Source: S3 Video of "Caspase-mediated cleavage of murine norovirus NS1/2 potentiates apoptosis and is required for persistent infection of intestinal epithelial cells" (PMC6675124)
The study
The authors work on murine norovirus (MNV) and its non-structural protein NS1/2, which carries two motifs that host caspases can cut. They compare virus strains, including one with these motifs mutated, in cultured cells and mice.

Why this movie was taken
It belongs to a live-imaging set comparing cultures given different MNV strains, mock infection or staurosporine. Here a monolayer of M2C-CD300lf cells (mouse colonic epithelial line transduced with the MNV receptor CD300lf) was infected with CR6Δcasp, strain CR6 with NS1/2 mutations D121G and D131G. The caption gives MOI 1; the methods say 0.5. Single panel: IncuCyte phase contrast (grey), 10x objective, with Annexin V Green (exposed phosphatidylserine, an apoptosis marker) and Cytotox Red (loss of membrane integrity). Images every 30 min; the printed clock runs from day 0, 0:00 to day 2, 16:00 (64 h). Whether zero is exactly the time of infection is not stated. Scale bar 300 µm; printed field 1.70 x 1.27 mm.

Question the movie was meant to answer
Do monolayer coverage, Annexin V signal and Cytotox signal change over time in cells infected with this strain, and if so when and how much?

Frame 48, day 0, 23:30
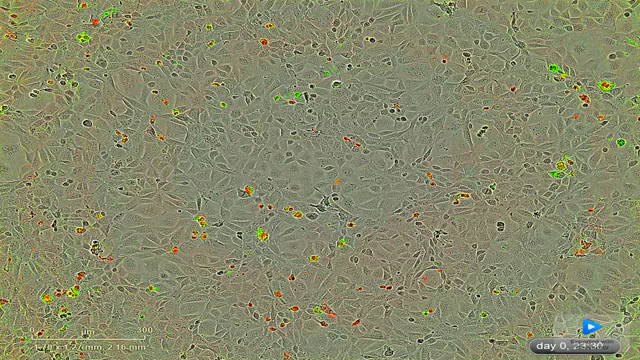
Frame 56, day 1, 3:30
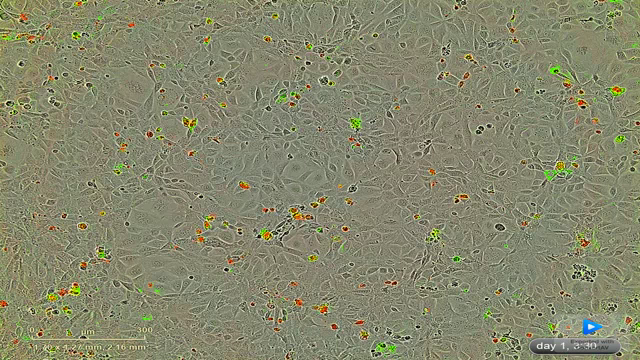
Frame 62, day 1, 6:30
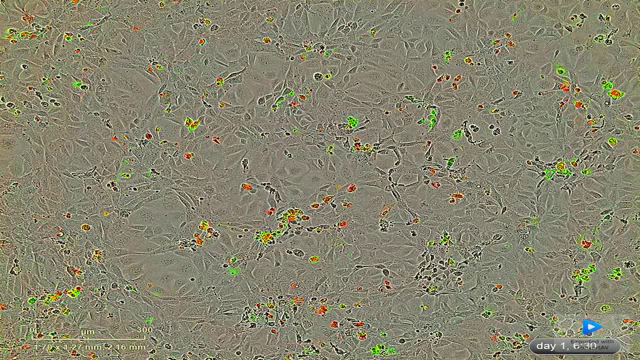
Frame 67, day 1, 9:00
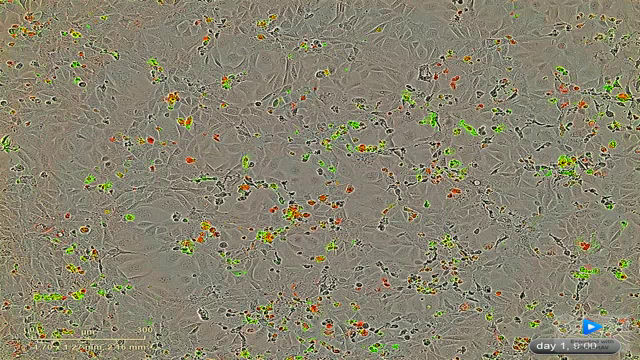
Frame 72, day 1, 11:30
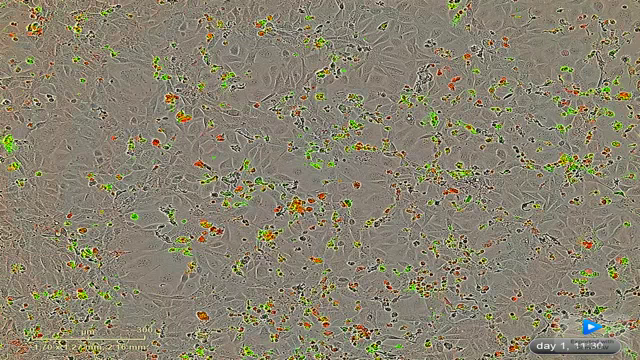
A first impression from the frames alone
The virus receptor may also help survivors hold or engulf corpses. Established: CD300 family member CD300lf can bind phosphatidylserine and modulate apoptotic-cell uptake in myeloid cells, and it was transduced into all these epithelial cells. Seen: many corpses stay attached, and survivors lie directly beside them, while about a third of labelled bodies per 4 to 5 h lose their label or place. Inference: CD300lf could tether phosphatidylserine-positive bodies to survivors or assist engulfment, which could hide or quench label and deliver virus-laden debris. The movie shows no uptake directly, and CD300lf may not signal this way in epithelium.

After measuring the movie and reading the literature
Dead cells mostly move rather than being cleared
In one norovirus-infected gut-cell sheet, labelled dead cells that leave their spot have mostly just shifted a short way, and they stay put in a drug-killed culture with few living neighbours, so the movie gives no sign that the virus receptor helps cells hold or eat them.

The tests that would decide the receptor claim cannot be run here: no cells without CD300lf were filmed, uptake was not imaged, and the medium was not assayed. What the movie can test is whether corpses disappear, and whether they need living neighbours to stay.

The first part of the observation stands. Labelled bodies accumulate from about frame 60, on or beside flat survivors. Contact is expected in a confluent sheet.

The apparent loss is mostly relocation. I tracked isolated bodies through five 5 h windows after drift correction. In CR6dcasp, 259 of 396 body-windows ended with the body away from its original spot, but 244 of those 259 were still tracked; only 15 of 396 were lost. The tracker is imperfect: it noticed 307 of 381 artificial erasures, giving a corrected loss near 5%. With unambiguous links only, 94 of 179 kept bodies moved and 10 of 189 were lost, so some of the movement was overstated but the result holds. Label strength changed little. None of eight 'lost' bodies I looked at shows clear uptake, though small events would be invisible.

CR6 (13 of 701 lost), CW3 (15 of 302) and mock (6 of 71) behave similarly. In the staurosporine movie, with few survivors, 3 of 500 were lost and 2 of 497 moved. Attachment therefore does not need living tethers in that culture. Red dye fades there in place: 9% of 111 red bodies are still red after 34 h, while phase texture remains at every position.

Some results go the other way. Loss is higher where living cells remain, as engulfment would predict, and only 49% of red spots persist in place over 24 h in CR6dcasp, a span in which I did not separate movement from loss. Detachment fits these too, and staurosporine itself alters motility and uptake. I cannot say what moves the corpses: the co-motion test failed its own control.

The premise is established elsewhere. CD300lf is described as a phosphatidylserine and ceramide sensor whose pocket is flanked by the norovirus-binding loops; CD300f acts in macrophage uptake; gut epithelial cells engulf infected neighbours using other receptors. The source paper itself suggests epithelial uptake of apoptotic cells, and Figs 8-11 do not track corpses.

My reading: corpses persist, shift and clump, and the 'third lost' is chiefly relocation. Receptor-driven holding or eating remains untested. A useful test would feed pH-sensitive-dye-labelled corpses to parental, CD300lf and binding-dead CD300lf cells without Annexin V present.

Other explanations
1. CD300lf-dependent tethering or engulfment, visibly recorded here (about 4%). For: a review describes CD300lf as a phosphatidylserine/ceramide-binding death sensor; macrophages use CD300f for efferocytosis; loss is higher where cells live. Against: bodies remain attached with few survivors; tracked loss is small (15 of 396); none of 8 'lost' bodies inspected shows clear uptake. Annexin V in the medium could mask phosphatidylserine (inference).

2. Receptor-independent uptake by epithelial cells, explaining part of the roughly 5% loss (about 25%). For: gut epithelial cells engulf infected neighbours through phosphatidylserine, C1q, CD36 and integrin-alpha-v. Against: no clear internalisation in the 8 inspected, though resolution (2.66 um per pixel) would hide small events.

3. Detachment or floating out of focus, explaining part of the loss (about 40%). Fits abrupt loss; medium not assayed.

4. Dye loss. Clear for red in staurosporine (9% of 111 still red) and in the falling curve of Fig 10A; minor over 5 h in CR6dcasp.

5. Jitter and tracking mistakes. Real: stage jumps and 19% missed erasures. Limiting to unambiguous links lowers the moved fraction from 64% to 53% but does not reverse the result.

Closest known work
Nearest opened: PMC6630345 (passages), a review stating that CD300lf senses phosphatidylserine and ceramide and that its phospholipid pocket is flanked by the loops that bind MNV. Same receptor and ligand; no epithelial corpse uptake. What would be left as new is CD300lf-dependent holding or uptake of infected corpses by epithelium, which this movie does not show.

PMC6675124 (source, opened): suggests epithelial uptake of apoptotic cells in MNV infection, without CD300lf in that role.

PMC12150758 (opened, passages): CD300f drives uptake of phosphatidylserine-bearing rickettsiae by macrophages; same receptor, different cargo and cell.

PMC10837083 (opened, passages): gut epithelial cells engulf Salmonella-infected neighbours; same cell class, other receptors tested.

PMC7162533 (opened, passages): CD300lf is the physiologic MNV receptor; CD300 ectodomains bind phospholipids on dying cells.

PMC7431780 (opened, passages): MNV-critical CD300LF residues flank the phospholipid pocket.

PMC3178745, PMC4151829, PMC4905414 (CD300f/CD300 and efferocytosis): not openable; leads only.

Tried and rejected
Fixed-position persistence alone was rejected as a clearance measure: it counts movement as loss, while crowding hides loss. The corpse-survivor co-motion test is rejected as uninformative: positive at 0.41-0.67 with possible body-pixel leakage, 0.02-0.08 with bodies blanked, and its added control recovered a known warp at 0.57, 0.58 and 0.13 on identical frames but only 0.07-0.19 on real next frames. Loss is higher with living cells than in staurosporine, but drug effects, motility and detachment confound that comparison. Mock has only 71 body-windows.

